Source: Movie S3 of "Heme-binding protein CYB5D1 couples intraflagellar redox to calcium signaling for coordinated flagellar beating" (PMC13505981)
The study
The authors work with the two-flagellated green alga Chlamydomonas reinhardtii. They ask how redox state and calcium inside the flagella relate to the coordination of the two flagella, using cells with and without CYB5D1, a radial spoke protein with a cytochrome b5-like domain.

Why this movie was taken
It shows living cells held in 1% agarose and treated with 0.4 mM t-BOOH, an oxidant. Three panels, labelled in the frames: left, CC125 (wild type); middle, cyb5d1 (null mutant); right, D58G (cyb5d1 expressing CYB5D1 with a point mutation in the predicted heme-binding site). Green is presumably the GCaMP6s signal of the calcium sensor MatryoshCaMP6s (brighter when calcium rises), fused to a dynein Kelch domain that anchors it along the flagellar axoneme. The caption says confocal; the text says STED microscope. The printed clock runs from 0 to 20 s, 61 frames, about 0.33 s apart. Each panel has its own scale bar; length not stated. The frames do not label which flagellum is cis (nearer the eyespot) or trans.

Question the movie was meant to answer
Under oxidant, how does the calcium signal in each of the two flagella behave over time, and does it differ between the three strains?

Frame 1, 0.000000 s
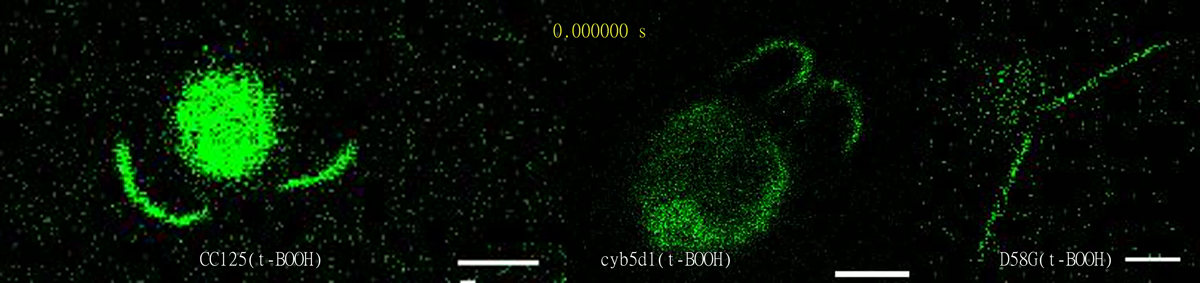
Each *Chlamydomonas* cell swims with two flagella, cis and trans, powered by dyneins that slide axonemal microtubules. Radial spokes pass signals from the central pair to those dyneins. In other work, submicromolar calcium shifts the balance between cis and trans, which lets the cell steer, and redox state also tunes dynein activity. CYB5D1 sits in the spokes and may link the two inputs through its heme-binding domain. The sensor is anchored along the axoneme, so its signal should report calcium near the motors. The test is whether t-BOOH makes calcium behave differently in the two flagella, and whether this requires CYB5D1 or its predicted heme site.

At the start, both flagella of all three cells carry detectable sensor signal along much of their visible length, so neither flagellum is silent. The wild-type flagella curve back beside the body, the cyb5d1 pair is hooked and the D58G pair is nearly straight; in agarose, these shapes need not be normal beating postures. The mutant's body signal forms a cup thickened opposite the flagella, matching chloroplast shape, so it probably includes autofluorescence rather than calcium alone. Body and background brightness differ greatly between panels, so changes within each cell are safer evidence than absolute levels. Cis and trans cannot be assigned here.

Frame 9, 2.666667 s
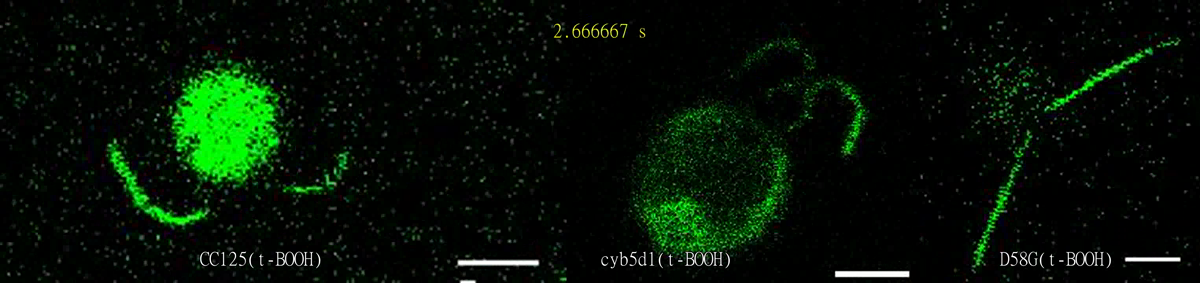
The mutant's flagella appear to take calcium up and clear it out of step. In cyb5d1, one flagellum is the brighter at 0.33-0.67 s, its partner clearly dominates at 1.33-1.67 s, and the first leads again at 2.67 s. The body signal stays fairly steady and both hooks keep their shape, so a simple gain change or large bend is unlikely. Dominance switches quickly because each rise takes only a frame or two; each fall is gradual, losing about two-thirds of its signal in roughly 0.7-1.1 s, a course that fits calcium removal and GCaMP6s unbinding. The first flagellum brightens from its outer half both times, before its base. Each flagellum probably balances its own calcium entry and removal, and losing CYB5D1 may let the two drift apart under oxidant, though slight focal shifts may contribute.

The D58G flagella start dim, fluctuate unevenly, then are both bright by 2.33-2.67 s, without the mutant's clear exchange.

In wild type, both flagella stay lit through 1.67 s, apart from a shared thinning at 0.67 s. One keeps re-bending, so its motors still work, and its later broken, weak signal may be movement through the scan or focal plane rather than falling calcium.

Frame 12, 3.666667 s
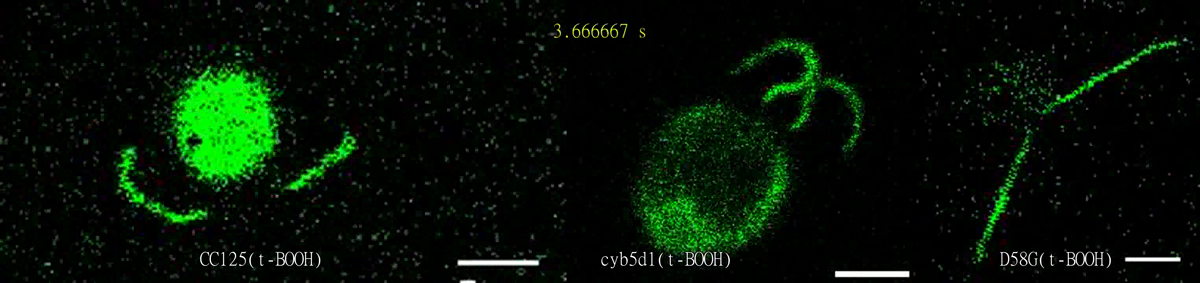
The cyb5d1 flagella hand over calcium dominance again, supporting out-of-step control. The leading flagellum, at first bright mainly toward its tip, lights up to its base by 3.0 s and holds through 3.33 s while its partner fades almost to background. At 3.67 s the partner brightens, most strongly in its proximal half, as the leader dims without going dark. Both hooks keep their outlines and the body signal changes little, so each axoneme probably sees its own rise and fall in calcium. The leader loses only about a quarter of its signal per frame, slow enough for calcium removal and GCaMP6s unbinding, so no focal tilt is needed to explain it.

In wild type, the flagellum that looked broken is continuous again at 3.0 s and straightens by 3.67 s, which favours movement over calcium loss. Its partner bends more sharply near the tip, so both flagella remain active and bright together.

One D58G flagellum dips at 3.0 s and recovers by 3.33 s, while the other stays lit. This is ordinary flicker, not a handover.

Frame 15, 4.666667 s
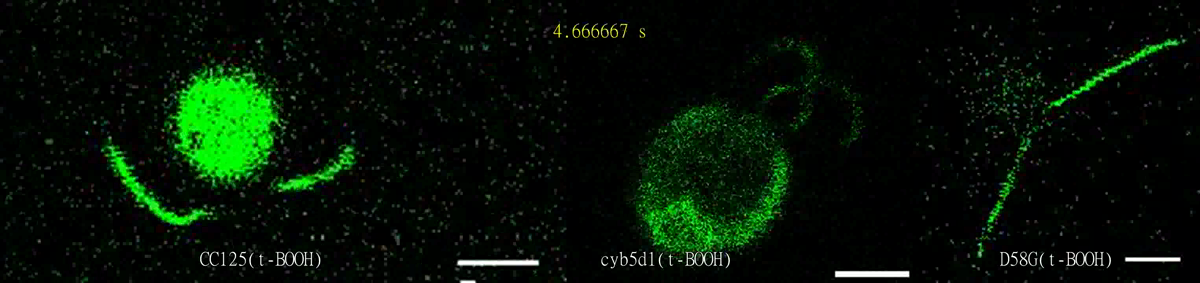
The cyb5d1 flagella now lose calcium signal together rather than trading it, because two staggered pulses overlap in their tails. One flagellum has been declining since 3.0 s and its partner since 3.67 s; both fade stepwise at 4.0 and 4.33 s to a faint trace by 4.67 s, each losing about two-thirds of its signal in 0.6-0.8 s. The hooks keep their outlines and the body signal persists, so bleaching, a gain change or large movement is unlikely. The smooth decline fits calcium removal followed by GCaMP6s unbinding. The near-body stretch fades slightly last, perhaps because calcium lingers there. A shared fall therefore need not mean a shared command: neither flagellum has taken in fresh calcium while both clear it.

In wild type, both flagella re-bend but stay lit, dipping at 4.0-4.33 s and recovering together by 4.67 s.

The D58G pair begins to diverge: one flagellum brightens from 4.0 s while the other weakens, especially proximally. This modest asymmetry may hint at separate calcium control, but it is not yet a handover.

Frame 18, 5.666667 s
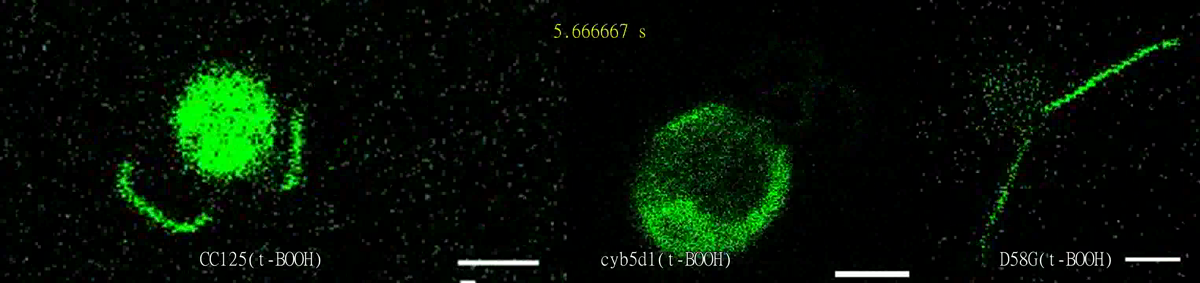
The cyb5d1 flagella stay in a shared low-calcium state instead of handing dominance back: the faint traces left at 4.67 s thin further and are almost at background by 5.33-5.67 s. Neither recovers, so calcium entry has probably stayed low in both. The body rim sharpens and brightens over the same frames, which argues against bleaching or lower gain, but leaves open that a small tilt or focal shift is carrying the flagella partly out of the plane.

In wild type, one flagellum swings abruptly against the body between 5.33 and 5.67 s, while its partner curls more gradually in the same frames and then holds. Both axonemes are therefore bending in the same short window, though by different amounts, and both keep their sensor signal. The swung flagellum's patchier look is probably motion during the scan.

The D58G asymmetry persists: one flagellum stays bright while the other remains weaker, ending about two and a half times dimmer at 5.67 s. Lasting over a second, it looks more like a sustained calcium difference than flicker, still without a handover.

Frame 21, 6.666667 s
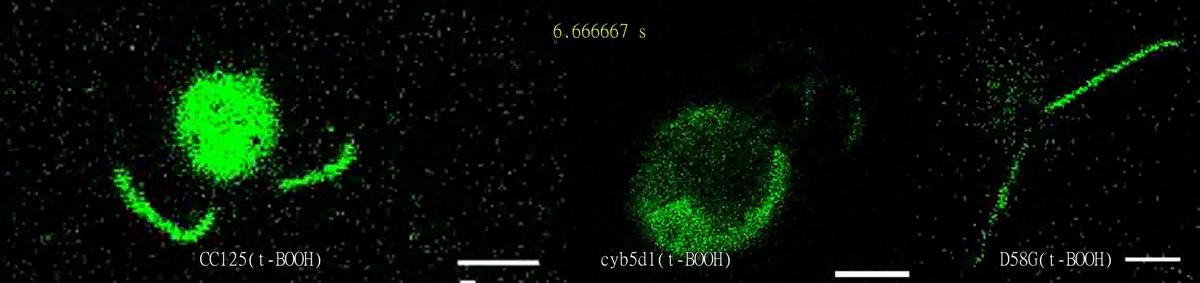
The cyb5d1 pair leaves its shared low-calcium state through one flagellum only. That flagellum lights up in a short stretch toward its tip at 6.0 s, then fades through 6.33 s to a thin trace by 6.67 s, while its base and its partner stay near background. The same flagellum also brightened from its outer half at 0.33 and 2.67 s, but those rises filled the axoneme and this one did not, so calcium probably entered distally and failed to spread. In other work, the voltage-gated channel CAV2 sits in the distal flagellum, and its loss weakens calcium influx most there (PMC9891718). However, the body rim dims over the same second, so a tilt bringing the tip into focus could also contribute.

In wild type, the flagellum that had folded against the body reopens from its base: the bend moves outward by 6.0 s and flattens by 6.67 s, which fits dynein activity passing from base to tip, although sampling at 3 Hz could miss faster beats. Its partner dims at 6.0-6.33 s and recovers, so both end bright.

The D58G asymmetry persists at more than twofold. The weaker flagellum keeps a patch of signal midway but stays faint at its base and tip, with no handover.

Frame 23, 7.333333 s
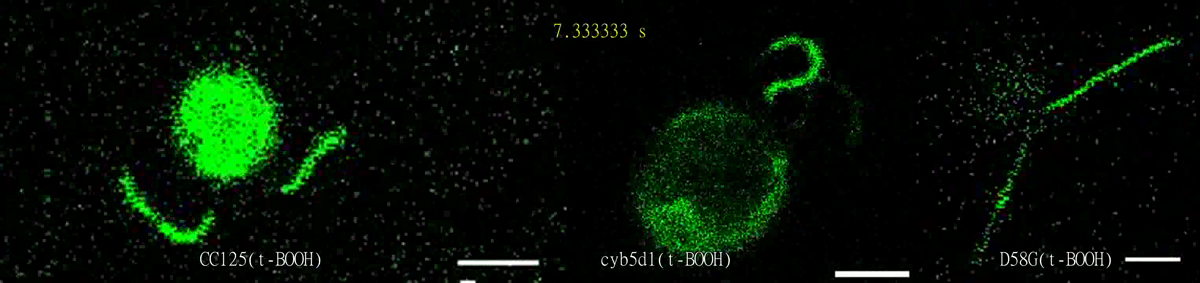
The cyb5d1 flagella resume out-of-step calcium signalling. The flagellum that stayed near background during its partner's brief distal flash lights up between 7.0 and 7.33 s from its base around its hook, but its outermost stretch is still dark, while the partner keeps only a faint distal trace. Calcium probably entered or spread from the base side this time, unlike the earlier local flash near a tip, although a bend of the tip out of the plane could also hide it. At 7.0 s the flagellum was already faintly visible along nearly the same path and the body hardly changes, so a calcium rise is more likely than a tilt into focus. GCaMP6s can also brighten faster than it dims. This weakens the focal-loss explanation for the shared quiet period, without ruling it out.

In wild type, one flagellum swings toward the body from its base by 7.33 s and its outer curve reverses, while its partner largely holds its bend. Movement is uneven, yet both stay bright.

The D58G asymmetry persists, with only patchy flicker in the weaker flagellum.

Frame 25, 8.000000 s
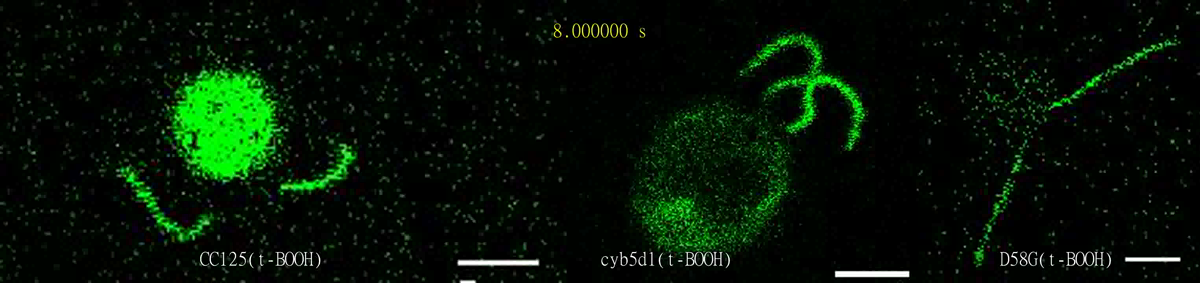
The cyb5d1 flagella move from out-of-step calcium to a shared high state. The flagellum that lit up by 7.33 s fills to its tip at 7.67 s and stays bright at 8.0 s, while its partner regains some distal signal at 7.67 s and then lights along its whole length by 8.0 s. This is recruitment rather than a handover, probably because calcium enters the second flagellum before the first has cleared its own. The mutant can therefore be high together, low together or split. The body dims slightly as the partner brightens, so gain is an unlikely cause, but a focal tilt remains possible. The hooks now touch or cross, making their proximal halves hard to assign.

In wild type, one flagellum sweeps against the body by 7.67 s and swings back out by 8.0 s, while its partner sharpens its near-base bend. Both dim in step, by about a third. It is the fifth such shared dip, spaced about 1.8 s apart and each falling as the flagella swing, so the pair follows one common bend cycle. The dips track that movement, so calcium need not have changed.

The D58G asymmetry narrows at 8.0 s: the brighter flagellum dims as the weaker one brightens, most at its tip. One frame cannot establish a handover.

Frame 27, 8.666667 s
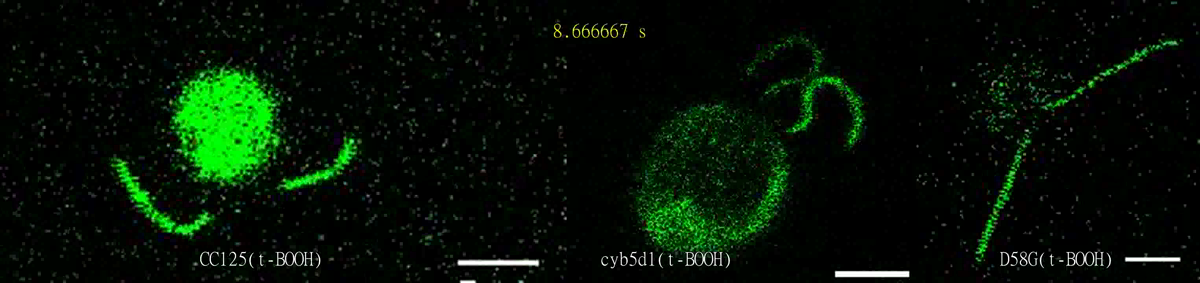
The cyb5d1 flagella split again: one loses calcium signal while the other keeps most of its own. The fading flagellum weakens along its whole visible length at 8.33 s and is faint by 8.67 s. This graded loss suits calcium removal followed by GCaMP6s unbinding. The split also clarifies the crossing: the short arm near the body fades with the outer hook, so these are probably one flagellum, while the bright axoneme runs from beside the body over to the opposite tip. Both keep their shapes, arguing against a large bend, but the body rim brightens again, so a tilt could exaggerate the loss.

In wild type, one flagellum opens its bend, while the other flattens and re-bends distally. Both stay bright, so motility continues without a sustained split.

In D58G, the formerly weaker flagellum lights up continuously, including proximally, by 8.67 s and matches or slightly exceeds its partner. The long asymmetry has therefore closed, but the partner stays lit, so this is not a full handover.

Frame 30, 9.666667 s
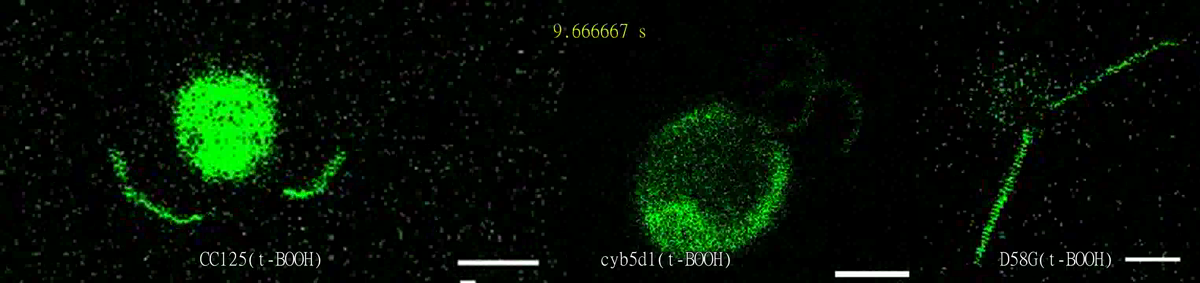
The cyb5d1 flagella return to a shared low-calcium state, reached this time one after the other. The flagellum that kept its signal through the last split weakens along its whole length at 9.0 and 9.33 s and is a faint trace by 9.67 s, while its already dim partner thins further. The staggered loss suggests that calcium entry stopped separately in each axoneme and removal then caught up. Both hooks keep their outlines, but the body rim strengthens again as the flagella fade, as in the earlier quiet period, so a recurring tilt remains a serious alternative.

In wild type, both flagella re-bend and their signals thin together by 9.67 s without disappearing. This is the next dip in their common cycle of about 1.8 s, falling again as they swing, so movement through the scan or focal plane explains it more simply than a shared calcium fall.

In D58G, the flagellum that had just caught up now leads about twofold, bright to its base from 9.33 s, while its partner is weaker but still lit. The long asymmetry has reversed, as a slow, partial handover rather than the mutant's abrupt switching.

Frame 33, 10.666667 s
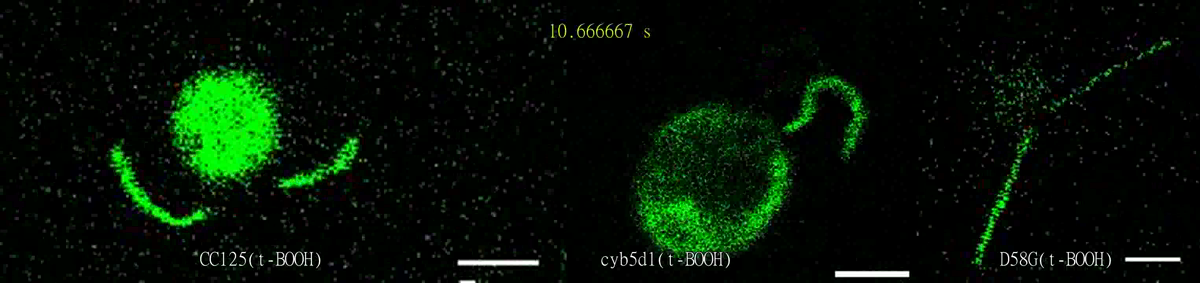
The cyb5d1 cell leaves its second shared low-calcium state through one flagellum alone. Both axonemes stay near background through 10.33 s, then one lights along its whole length, base to tip, by 10.67 s while its partner remains barely visible. The hook path hardly changes, so this fits a rapid calcium rise better than a tilt, although a shift of that flagellum alone remains possible. With only one flagellum lit, the crossing is resolved: its trace runs unbroken from its own base beside the body to the hooked tip on the same side. It is the flagellum that kept its signal longer in the last split, so the one that fell silent last fires first, and each flagellum may start and stop calcium entry on its own schedule.

In wild type, the dip is brief and recovery slightly staggered: one flagellum regains signal by 10.0 s while the other is patchy, and both are bright again by 10.33 s as they re-bend.

The reversed D58G asymmetry persists for another second and deepens to nearly threefold, supporting a slow, partial handover.

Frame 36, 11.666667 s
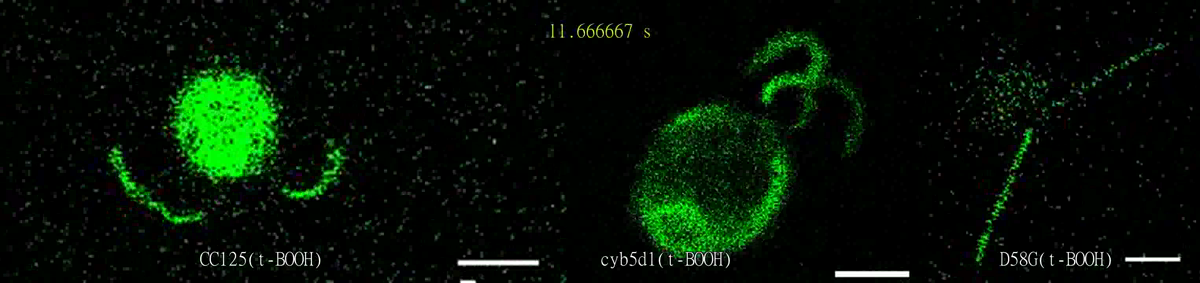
The cyb5d1 flagella complete a clear calcium handover. The flagellum that fired at 10.67 s weakens along its whole length through 11.0 and 11.33 s and is faint by 11.67 s, while its partner stays near background until 11.33 s and then lights from base to tip within one frame, brightest proximally. A fast rise and a fall over about a second are what GCaMP6s should give when calcium enters abruptly, is removed, and the sensor unbinds. The fading hook keeps its outline and the body changes little, so a gain change is unlikely, though tilt of the flagella alone remains possible. The partner fires only once the first is well into its decline, but the mutant's earlier shared states argue against strict alternation.

In wild type, one flagellum straightens, then re-bends, while its partner shifts less. Both become thinner and patchier by 11.67 s, another dip in their common bend cycle and so more likely movement than falling calcium.

The D58G asymmetry persists at about threefold, with both flagella slightly dimmer.

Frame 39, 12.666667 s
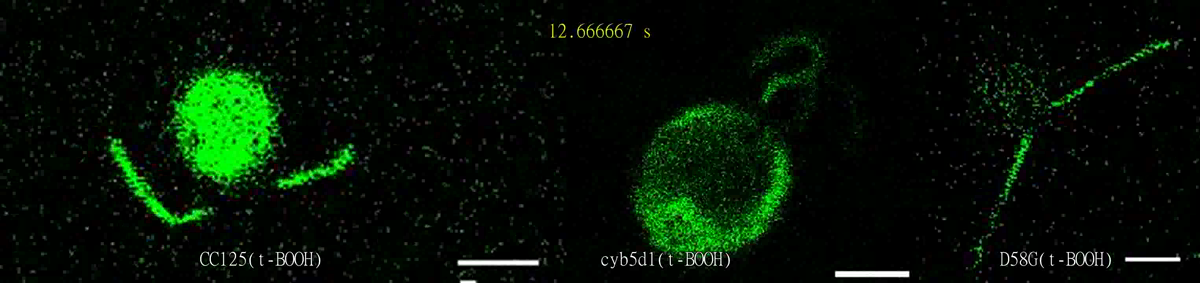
The cyb5d1 flagella slide from their handover toward another shared low-calcium state. The flagellum that fired at 11.67 s loses signal gradually along its whole hook, most slowly near its base, and its partner, already declining, is almost at background by 12.67 s. Calcium entry has probably stopped in each in turn, leaving removal and sensor unbinding. The body and fading hook barely move, so this decline is harder to blame on tilt than the earlier ones.

In wild type, the shared dip ends in staggered recovery: one flagellum brightens by 12.0 s while the other stays patchy, then both are bright from 12.33 s as one straightens and its partner sharpens its bend. No lasting split follows.

The D58G asymmetry closes and may reverse. The weaker flagellum lights proximally at 12.0 s and reaches a bright tip by 12.67 s, while its partner fades distally. Calcium may be spreading outward, but these straight flagella could also be tilting through focus.

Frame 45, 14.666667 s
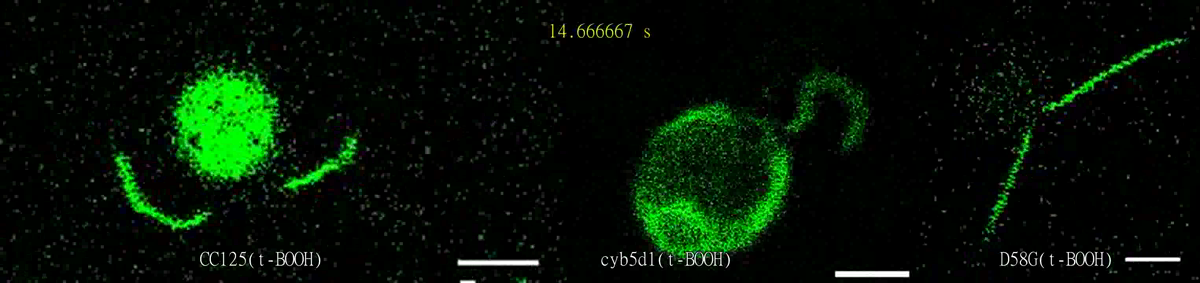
The cyb5d1 flagella pass calcium dominance on again, this time across a quiet gap. The flagellum that fired at 11.67 s keeps fading through 13.33 s, and both are almost at background at 13.67 s. Its partner, which last fired at 10.67 s, then lights along its whole hook by 14.0 s and stays bright, dimming slightly by 14.67 s. The body hardly changes, so a fresh calcium influx is more likely than whole-cell tilt. The last three firings have alternated between flagella, but at uneven intervals of about 1 and 2.3 s, suggesting loosely coupled entry rather than a fixed clock.

In wild type, one flagellum swings nearer the body and its distal part thins at 13.33-13.67 s, but it is bright again when it swings out at 14.0 s. Movement or focus explains this more simply than calcium loss; its partner stays lit.

The D58G reversal holds modestly: the new leader becomes evenly bright, while the other flickers but remains lit, still without a mutant-like switch.

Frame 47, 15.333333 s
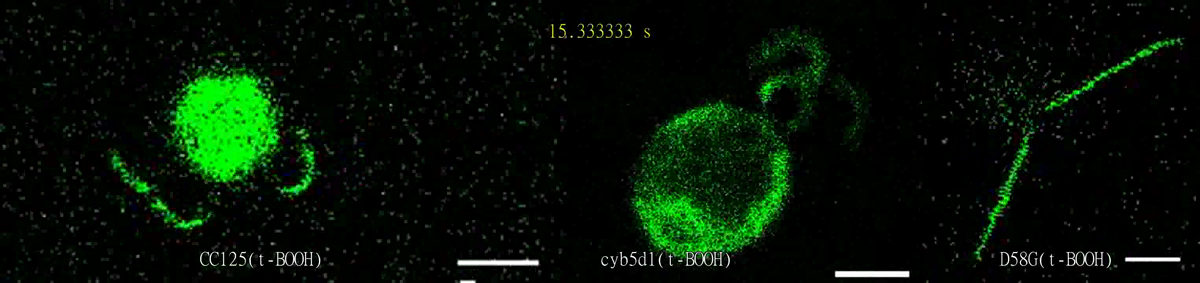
The cyb5d1 flagella hand calcium dominance over again. The partner lights along its whole length at 15.0 s while the first is still lit. By 15.33 s the first is only a faint distal trace, and the partner is still bright, most strongly near its base. The body rim does not change, so fresh influx into one axoneme and removal from the other is likelier than whole-cell tilt, though the flagella alone may shift. The last four firings have alternated, at intervals of about 1, 2.3 and 1 s. Both short gaps run in the same order, as did the two at the start (0.67 to 1.33 s and 3.0 to 3.67 s): the same flagellum fires first and the other follows within a second. The pair at 7.33-8.0 s ran the other way, so one flagellum's rise may help trigger its partner's, but two flagella with similar periods could also keep this order by chance.

In wild type, one flagellum swings in and curls toward the body by 15.33 s, while its partner loses some curvature. Both turn patchy together, which motion through the scan could explain without a calcium fall.

In D58G, the weaker flagellum brightens to its tip at 15.33 s, nearly closing the asymmetry in a single frame.

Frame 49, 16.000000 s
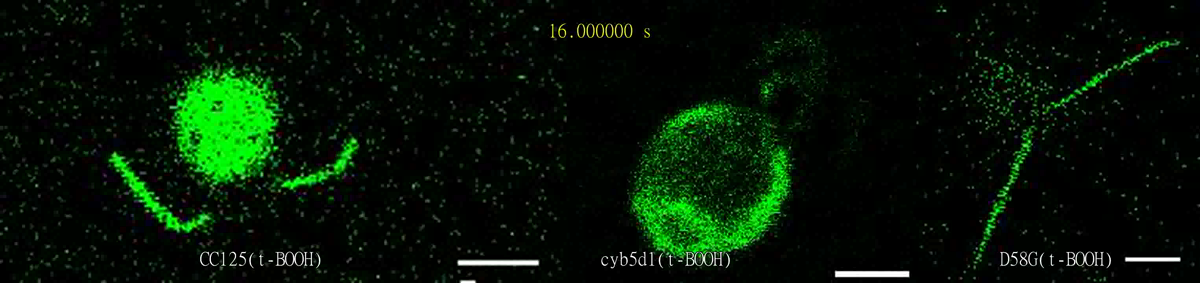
The cyb5d1 flagella slide from their latest handover into another shared low-calcium state. The flagellum that fired at 15.0 s weakens along its whole hook through 15.67 s and is faint by 16.0 s, fading last near its base, while its partner's distal trace disappears. This repeats the sequence after 11.67 s: the same flagellum fires second, then both go quiet, probably because entry has stopped in each and removal takes over. The near-base remnant, now seen repeatedly, could reflect slower clearance there or simply better focus. The body rim strengthens again as both fade, so tilt remains an alternative.

In wild type, the curled flagellum opens outward as its bend moves toward the tip. Its partner regains continuous signal first, at 15.67 s, and both are bright by 16.0 s. Such quick recovery fits the common bend cycle seen throughout rather than a calcium change.

In D58G, the two flagella stay nearly matched: one dims slightly by 16.0 s while the other holds, which is ordinary flicker without a handover.

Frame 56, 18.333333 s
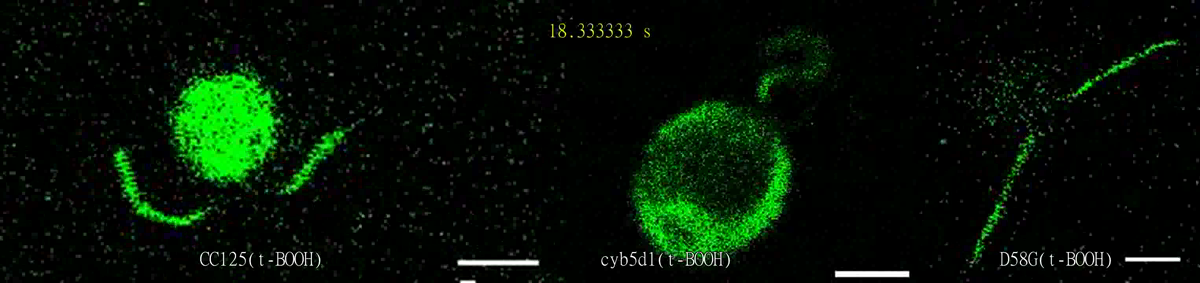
The cyb5d1 cell leaves its shared low-calcium state through one flagellum again. Both are almost at background at 17.0 and 17.33 s, then a hook lights in one frame at 17.67 s, strongest near its base, and is still lit, somewhat dimmer, at 18.33 s. The body changes little, which favours calcium influx over whole-cell tilt. The lit hook follows the same path as the flagellum that fired at 15.0 s, while its partner's path stays dark, so one flagellum has fired twice in a row. Strict alternation is broken, and quiet gaps do not dictate which flagellum fires next. The rise is about half as bright as the 11.67 s firing. Peaks have shrunk in both flagella over the last rounds while their traces broaden and the body rim brightens, so slow drift out of focus may hide part of the signal, including a weak firing of the partner.

In wild type, both flagella repeatedly bend and reopen. One turns thin and patchy at 17.33 s while its partner stays bright, but it recovers by 17.67 s, so no lasting split develops.

The D58G pair stays nearly matched, then thins by 18.33 s, one flagellum along its length and the other near its base, without a handover.

